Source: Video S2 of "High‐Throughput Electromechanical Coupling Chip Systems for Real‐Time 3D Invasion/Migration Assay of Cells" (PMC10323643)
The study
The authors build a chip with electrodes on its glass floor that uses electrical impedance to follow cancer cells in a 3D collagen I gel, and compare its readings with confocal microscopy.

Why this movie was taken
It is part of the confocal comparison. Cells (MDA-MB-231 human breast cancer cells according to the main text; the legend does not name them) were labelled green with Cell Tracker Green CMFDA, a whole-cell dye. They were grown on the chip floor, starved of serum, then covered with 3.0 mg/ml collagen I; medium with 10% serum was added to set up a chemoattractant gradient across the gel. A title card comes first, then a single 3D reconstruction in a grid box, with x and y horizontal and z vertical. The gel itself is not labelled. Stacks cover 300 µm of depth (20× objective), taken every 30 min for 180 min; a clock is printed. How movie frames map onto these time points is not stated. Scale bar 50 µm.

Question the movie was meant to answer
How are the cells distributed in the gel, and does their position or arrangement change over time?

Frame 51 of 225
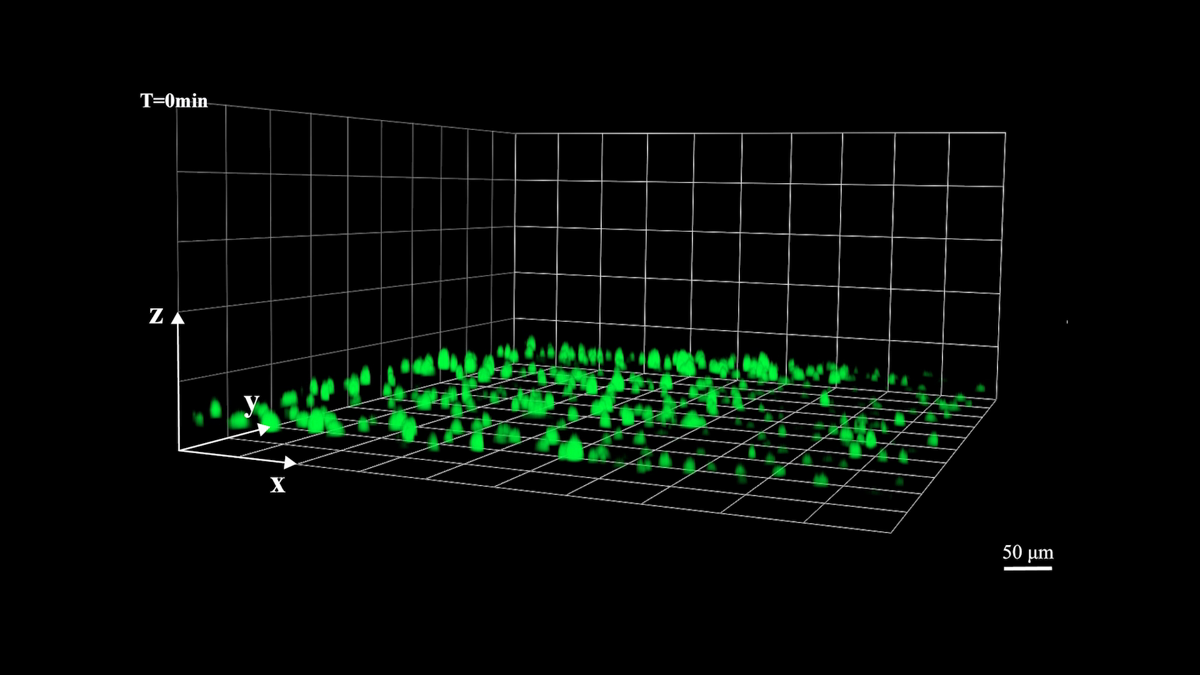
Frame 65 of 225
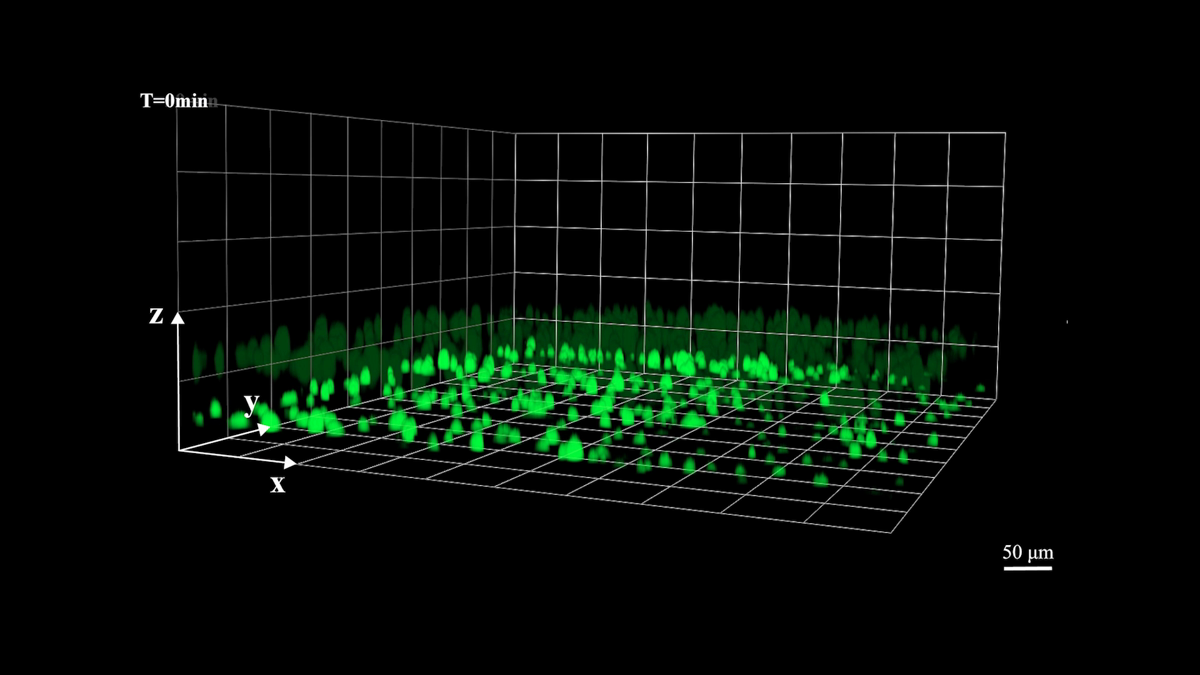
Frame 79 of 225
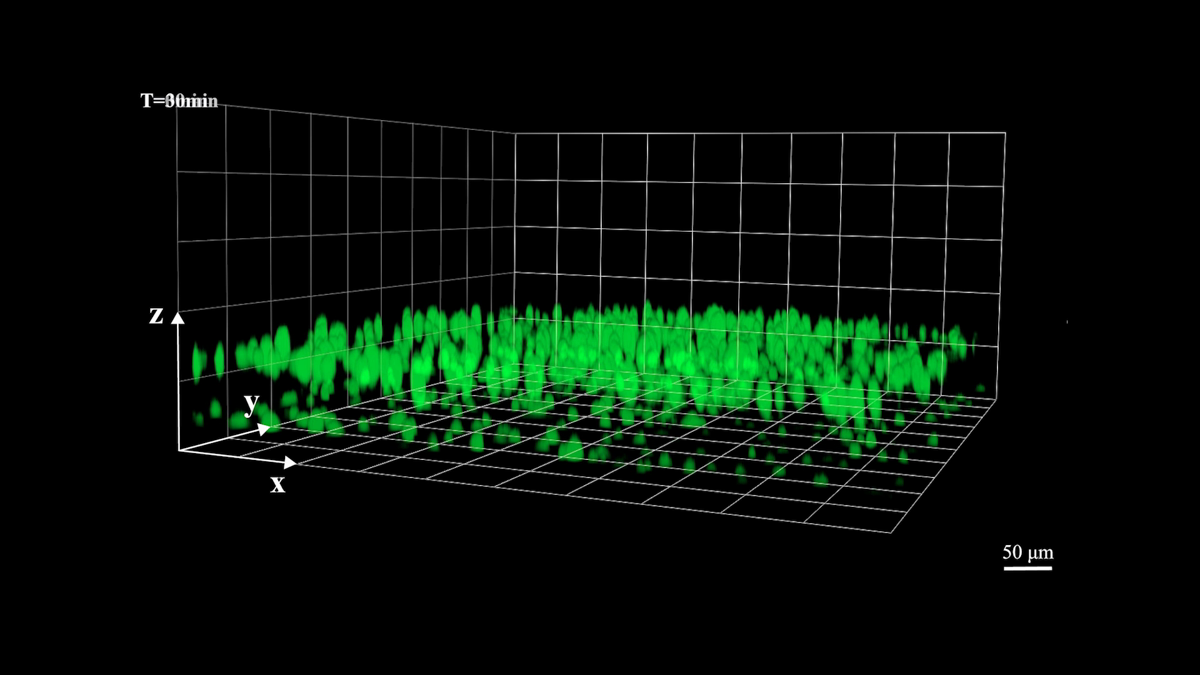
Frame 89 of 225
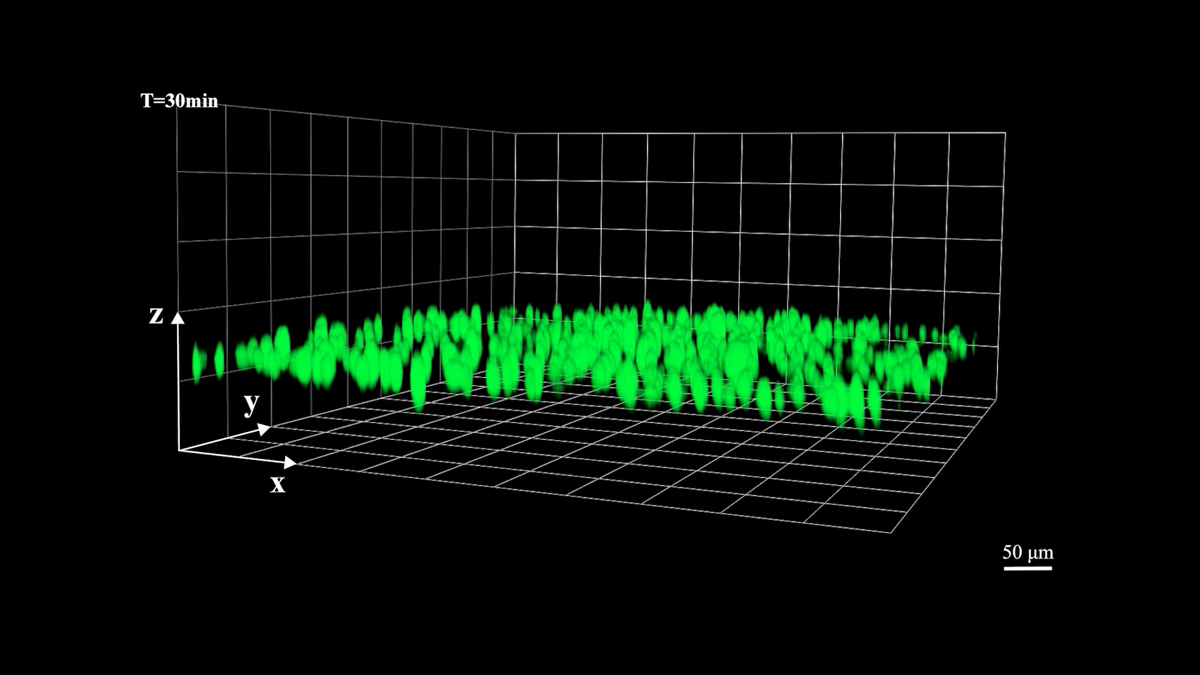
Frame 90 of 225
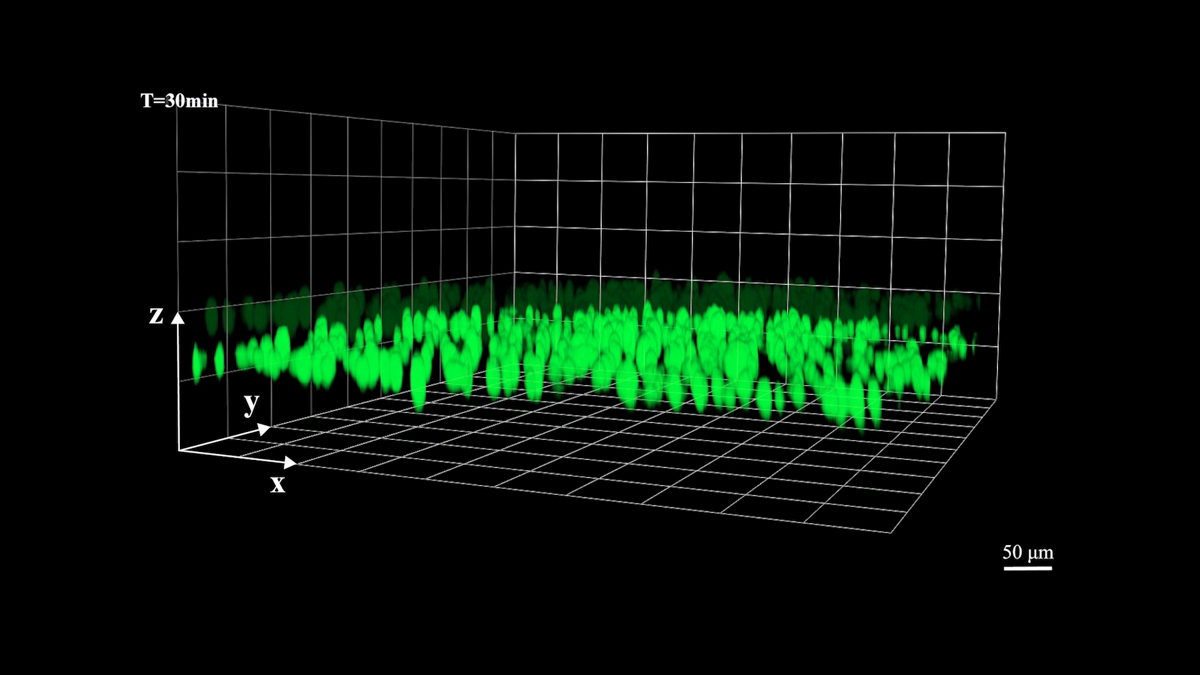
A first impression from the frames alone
The population rises about 175 µm yet stays one cell body thick, with order kept and no leaders or stragglers in the gel. Seen: each resolved stack (frames 51, 89, 114, 139, 165, 189, 214) shows one CMFDA-labelled layer, higher each time, with empty volume above and almost none below. Many recognisable neighbours reappear above their old places, especially after 60 min. The heights assume the box spans 300 µm. Established: the MDA-MB-231 speeds cited in the notes are several-fold lower, and differences in speed and persistence should broaden an invading front. Inference: passive carriage by a swelling or detaching gel, or lifting of the cell layer, fits better than many cells each invading. Tightly coupled migration would be a surprising exception for weakly adhesive cells. This also matters for the chip, because cells lifted off the electrodes could change impedance without invading.

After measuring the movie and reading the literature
Cell layer rises together with neighbours kept
In a chip assay meant to show cancer cells invading collagen, 450 of 548 cells could be followed through a 180 µm rise in three hours while hardly moving relative to their neighbours, which fits a layer being carried upward better than cells crawling separately, although the cause was not tested.

The tests that would decide the cause are missing: no bead, collagen signal, fixed-cell or cell-free time course exists here. What can be tested is whether cells keep their arrangement while they rise. They do.

The chip is meant to measure cancer cells invading collagen from the glass upward. In the main movie the calibrated layer height goes from 68 to 171 µm between 30 and 180 min, and the band fits a flat sheet in perspective plus blur. Heights match Fig. 4A. One small object stays on the floor.

The xy movie, S3, prints the height of each plane. About 540 cells are detected each time; 93-97% link per interval, against 25-30% for a null, and 450 of 548 are followed from 0 to 180 min. Their median relative displacement is 4.4 µm during a 180 µm rise. Patches correlate at 0.93-0.96, and flat spindle shapes remain. Focus varies only slightly more between cells at the end (0.164 to 0.180; positive control 0.273).

Not everything fits a rigid sheet. Private movement grows from 2.2 to 6.9 µm rms, nearly independently between neighbours. I read this as slow shuffling of living cells in a layer that is moved as a whole. It also gives no sign of strong lateral coupling, though vertical coupling could not be tested.

I infer that the layer is carried, most likely by coming off the glass with the gel (0.65). The same cell line elsewhere needed three days to reach 146-178 µm, with fewer than half of the cells invading. Swelling alone would not do it, because a gel fixed to the glass does not move at its base.

Stack drift (0.14) would also keep the pattern. A floor object, MCF-7 cells at two levels and dependence on gel and drug speak against it, each with a weakness. Coordinated migration (0.15), the authors' reading, is supported by the effects of GM6001 and paclitaxel, which could equally reflect adhesion. Impedance does not decide either: the authors' fitted matrix resistance falls too.

The paper plots the rise and the narrow peaks; I found no analysis of order or gel displacement. The claim covers one S3 field and one S2 field at 3.0 mg/ml, from rendered movies, not shown to be the same field.

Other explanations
1. Focus or stack drift, about 0.14. For: kept map, decelerating rise, shared lateral drift. Against: one floor object stays low in S2 from 60 to 180 min, but it could be a reflection; Fig. S20A shows MCF-7 cells at 0 and at 190-240 µm in one volume, a different cell line; height depends on gel and drug, and impedance, measured separately, changes too. Not closed.

2. Coordinated collective migration, the authors' reading, about 0.15. For: GM6001 and paclitaxel lower the rise; CIMI follows height. Against: 140 µm/h in the first half hour; spaced spindle cells; neighbours' private in-plane movements are nearly uncorrelated (0.16 or less), so no strong lateral coupling is seen. Vertical coupling could not be tested, and a strongly directed uniform response is not excluded. The drugs could also act on adhesion or anchorage.

3. Independent invasion of each cell, about 0.02. Against: 450 of 548 kept in place, little spread in focus.

4. Image selection or assembly, about 0.04. S3 planes were evidently chosen where cells are in focus. Different fields are excluded within S3 because the same cells recur; S2 and S3 heights agree to about 10 µm.

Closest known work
PMC10323643 (source, opened): same rise and thin bands, read as collective invasion. What is left as new: the cell-by-cell measurement that order is kept (450 of 548), and the untested reading that the layer is carried.
PMC7272586 (opened), nearest independent paper: the same cell line reaches 146 µm (1.5 g/l) and 178 µm (3.0 g/l) in THREE DAYS, with 43-50% of cells invasive and a distribution of depths. Similar depth and collagen; about 24 times slower and only part of the population. Geometry differs: seeded on top, no serum gradient mentioned in the passages read.
PMC6853323 (opened in passages): single cells of this line in collagen show broad speeds and backtracking, unlike ordered transport.
PMC4149355 (opened in passages): a collagen overlay makes an MDCK sheet fold from its edge and move inward; coherent, but epithelial, active and lateral.
PMC6136702: abstract only.
No paper found that describes whole-layer lift-off being read as invasion in an overlay assay; the searches cover openly licensed titles and abstracts only.

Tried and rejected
A check returned no output and was replaced by a check. A metric camera fit failed (27 px rms) and its heights were discarded for the 0.42 px fit. Registering S2 to S3 failed, so the floor object's lateral stillness cannot be set against the S3 drift. S2 silhouettes were inconclusive. A rigid sheet was rejected as an exact description: private movement grows with time. Relaxing the link tolerance from 6 to 9 px changed the chains only from 450 to 460 and hardly changed the displacements. The broad band at 30 min in S2 is accounted for by perspective. Shrinking apparent cell height was not interpreted: threshold, dimming and view change too.

